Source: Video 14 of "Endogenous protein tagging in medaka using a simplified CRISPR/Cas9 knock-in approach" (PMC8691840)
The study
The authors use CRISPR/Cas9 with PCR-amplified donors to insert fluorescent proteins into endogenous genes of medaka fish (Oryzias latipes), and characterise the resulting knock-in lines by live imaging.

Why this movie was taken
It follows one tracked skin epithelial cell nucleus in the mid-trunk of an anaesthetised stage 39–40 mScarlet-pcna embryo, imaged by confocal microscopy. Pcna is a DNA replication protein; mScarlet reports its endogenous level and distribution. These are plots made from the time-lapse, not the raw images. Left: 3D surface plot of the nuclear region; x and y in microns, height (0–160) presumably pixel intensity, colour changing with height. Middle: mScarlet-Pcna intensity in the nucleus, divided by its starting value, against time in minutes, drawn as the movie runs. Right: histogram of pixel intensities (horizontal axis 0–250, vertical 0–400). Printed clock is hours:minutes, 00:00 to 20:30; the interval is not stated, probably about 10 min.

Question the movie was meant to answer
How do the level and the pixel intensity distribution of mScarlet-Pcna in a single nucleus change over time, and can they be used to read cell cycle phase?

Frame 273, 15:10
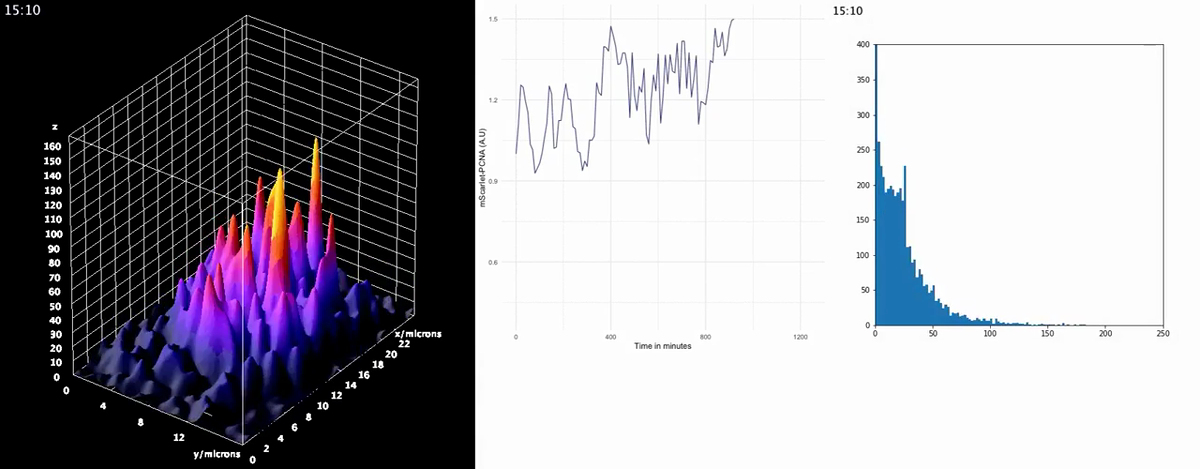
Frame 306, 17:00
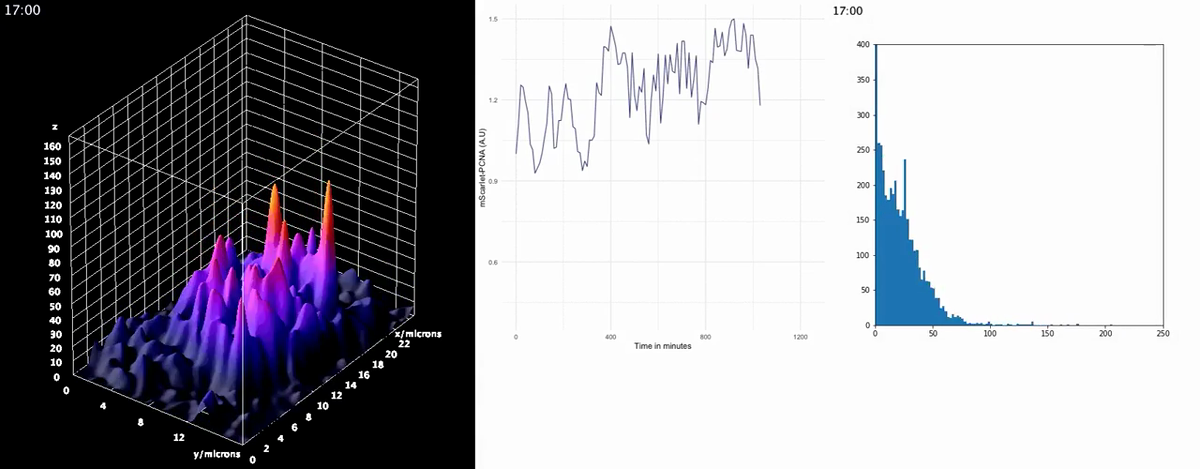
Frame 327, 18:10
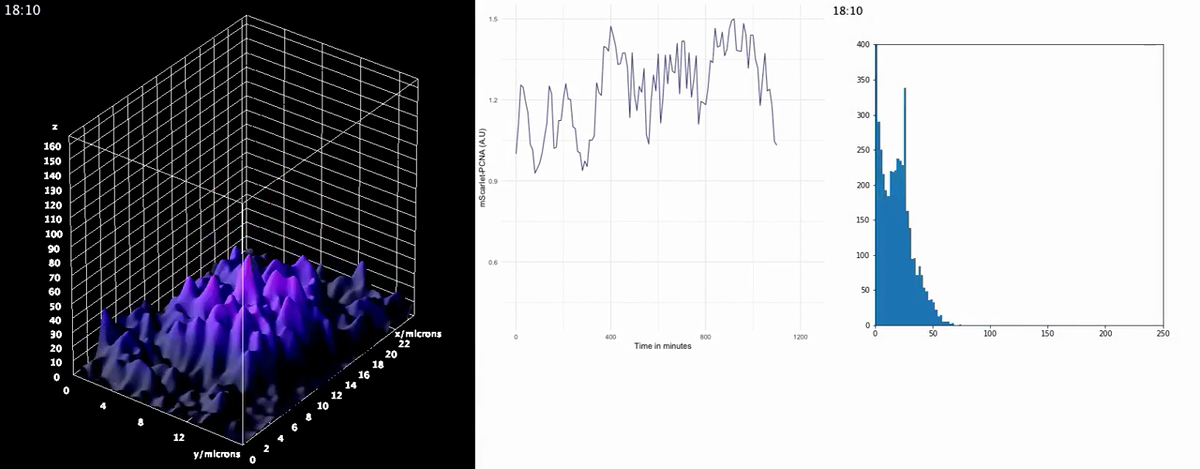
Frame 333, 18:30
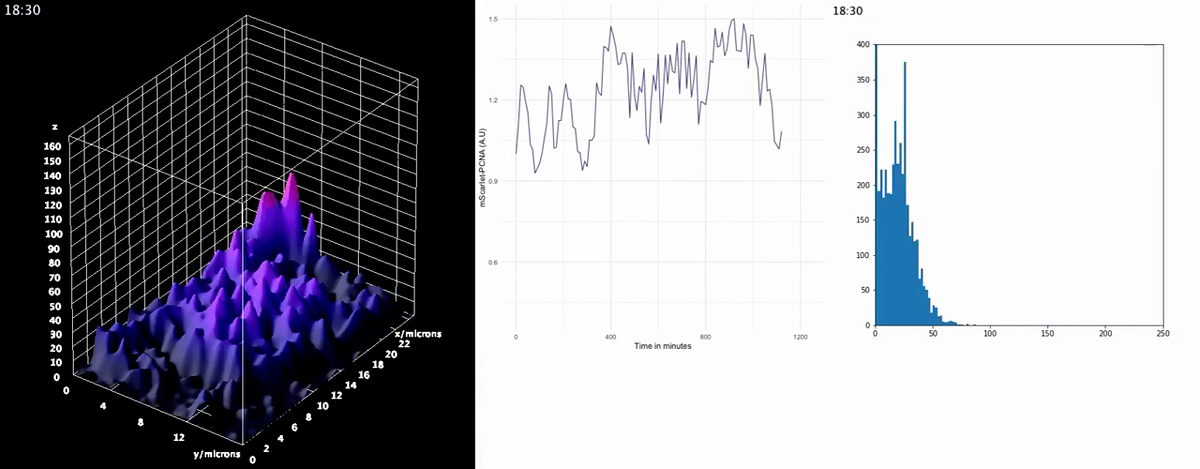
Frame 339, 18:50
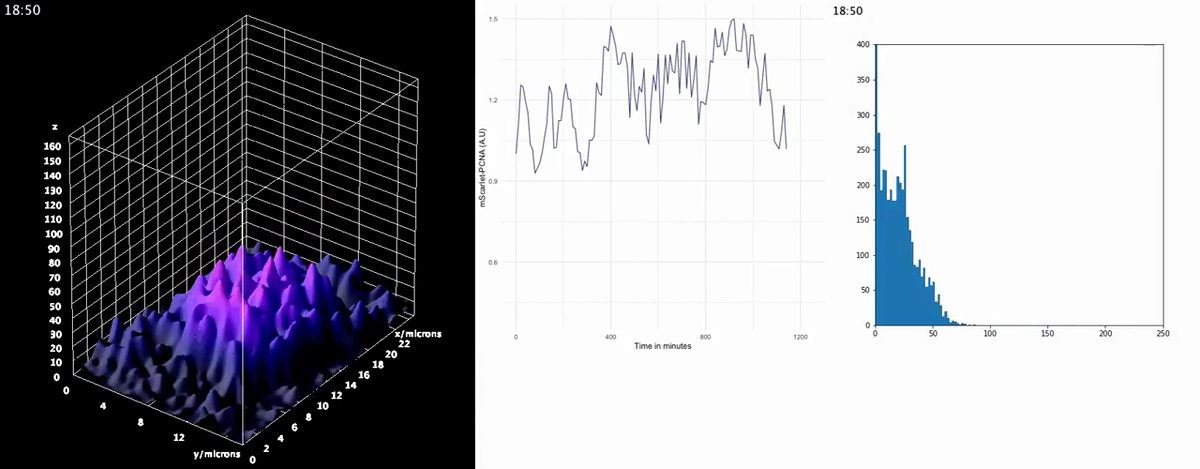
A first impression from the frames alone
Pcna seems to move reciprocally between nucleoplasm and foci, then the released pool drops within about 40 minutes. Frames: at 15:40-16:20 the pixel tail is longest, and intermediate pixels around 35-60 are sparse compared with 17:30. At 17:30 the foci are small and a clear shoulder appears at about 40-55. By 18:00-18:10 that shoulder shrinks and the level slides from about 1.37 to 1.05. Established: unloaded clamps rejoin the mobile nuclear pool. Inference: the shoulder may be a short release phase seen directly in the histogram. The later fall needs another process: nuclear swelling and dilution, export, degradation or movement. If real, a release shoulder followed by a drop would be a two-step S/G2 signature independent of choosing either widest distribution or last focus.

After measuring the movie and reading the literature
Replication spots fade; separate "release shoulder" not established
In the one fish skin nucleus that could be measured, bright DNA-replication spots fade and the whole nucleus then dims, but the proposed histogram "shoulder" is a single time point with near-equals when no spots are dissolving, and by eye only about two of nine dividing cells show such dimming before mitosis.

First, the limits. The claim needs whole-volume foci and nucleoplasm measurements and histograms from other dividing cells. Neither can be made from the files available, so everything measured here is one cell in one plane or projection. The one wider check, the paper's printed level traces, goes against a general two-step mark: only about 2 of 9 dividing cells show a sustained fall before mitosis (by eye).

Pcna is a clamp loaded on replicating DNA. In late S phase it gathers in bright foci, then becomes evenly spread. The first reader proposed seeing release itself: foci fade, a mid-intensity shoulder appears at 17:30, then the freed pool falls.

Much of the description holds. Foci fade between 16:40 and 17:40 in the histogram and in Video 12, which shows the same nucleus. The 40-55 bin doubles from 297 pixels at 15:40 to 610 at 17:30, and the level falls from about 1.37 to 1.04 by 18:10.

The shoulder is not established as a distinct phase. It lasts one time point, with 434 and 478 on either side. It ranks first in the movie, but 05:40, 06:40 and 07:30 come close long before foci dissolve. The bin mostly follows brightness (r=0.88). Allowing for that, 17:30 is about 2 SD high, and scaling its neighbours does not fully reproduce its shape, so a small real contribution remains possible.

In the image, foci contribution drops from 11.6 to 3.5 while signal between foci rises from 41.2 to 45.2, so about half the loss reappears. Release predicts that direction, and levels correlate at -0.55. But equal rises occur in 17-33% of earlier S-phase windows, and step-to-step changes are uncorrelated. Reciprocity is suggested, not shown.

The fall is the largest 40-minute drop before mitosis (25%), though early S has drops of 20-24%. The neighbour is steady, so laser change is unlikely. Area grows 6% while integrated signal drops 16%. Bright objects confuse the background at 18:20-18:30, and the level partly rebounds at 20:00. Movement, swelling in depth, export and degradation are untested.

The paper already plots this cell's narrowing distribution and G2 decline; width also declines from its maximum in the other eight cells by eye. Foci giving way to uniform labelling is known in human, zebrafish and plant cells, and a mobile pool is established. What is left as new is a possible brief nucleoplasmic rise in one cell, within ordinary fluctuation.

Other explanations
1. True release pulse then clearance (the reader's reading), about 0.12. For: order of events; nucleoplasm +10%, then -18%; level correlation -0.55. Against: no step-to-step anticorrelation; similar rises in earlier S phase; rebound at 20:00; about 7 of 9 dividing cells lack a sustained pre-mitotic slump.

The following concern the fall alone and may combine.
2. Axial position, tilt or focus change, about 0.4. For: surrounding ring rises from 7.0 (17:40) to 9.4-11.9 (18:20-18:30). Against: bright objects new to the field at 18:20 and 18:30, probably passing cells, explain at least the 18:30 rise; the fall had begun by 18:00. A steady neighbour does not exclude local movement.
3. Laser change or bleaching, about 0.05: neighbour box stays 15.5-18.5 while the target falls about 25%.
4. Swelling or dilution, about 0.2 as a contributor: area +6%; volume unknown.
5. Degradation or export, about 0.15: untested.

6. Encoding or plotting artefact for the shoulder, low: the same feature is in Video 13, though from the same source data.

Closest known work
Nearest: PMC5464964 (opened), endogenous mRuby-PCNA in human cells: narrow distribution in G1/G2, widest at end of S, with intensity distributions before and at the end of S. Same readout and foci-to-uniform change; passages read name no release shoulder.

PMC4440926 (opened), zebrafish PCNA chromobody: "dramatic localization shift from speckles to uniform nuclear labelling" shortly before mitosis. Same phenomenon in fish; no nucleoplasm budget in passages read.

PMC3447815 (opened), PCNA chromobody in HeLa: G2 scored at resolution of last focus; PCNA dissociates from early factories into the nucleoplasmic pool before re-associating later.

PMC4725372 (opened): bound and mobile pools at constant ratio through S; slow pool mostly absent in cells without visible replication pattern. Not an S/G2 time course.

PMC11311332 (opened): PCNA-mCherry in HeLa plateaus in G2, unlike this cell's fall.

PMC4945867 (opened): Arabidopsis whole-dotted-speckled-whole sequence.

PMC2175147 (Leonhardt 2000): could not be opened.

Left as new: only a possible transient nucleoplasmic rise before a fall, in 1 cell, not separated from ordinary fluctuation.

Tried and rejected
Shoulder as a unique event: rejected, near-equal shoulders in earlier S phase, although 17:30 ranks first. Pure brightness scaling of neighbouring histograms: explains much of the 40-55 excess, not its exact shape. Step-to-step anticorrelation: none (rho -0.02), although levels give -0.55. Permutation p=0.004 for the nucleoplasmic rise: not relied on, because serial wander gives equal contrasts 17-33% of the time. Laser or bleaching: neighbour flat. Planar swelling as sole cause: 6% is too small. My 20:10 histogram reading: digitisation artefact from a tinted frame, not used. Video 11 was not measured as a negative control.

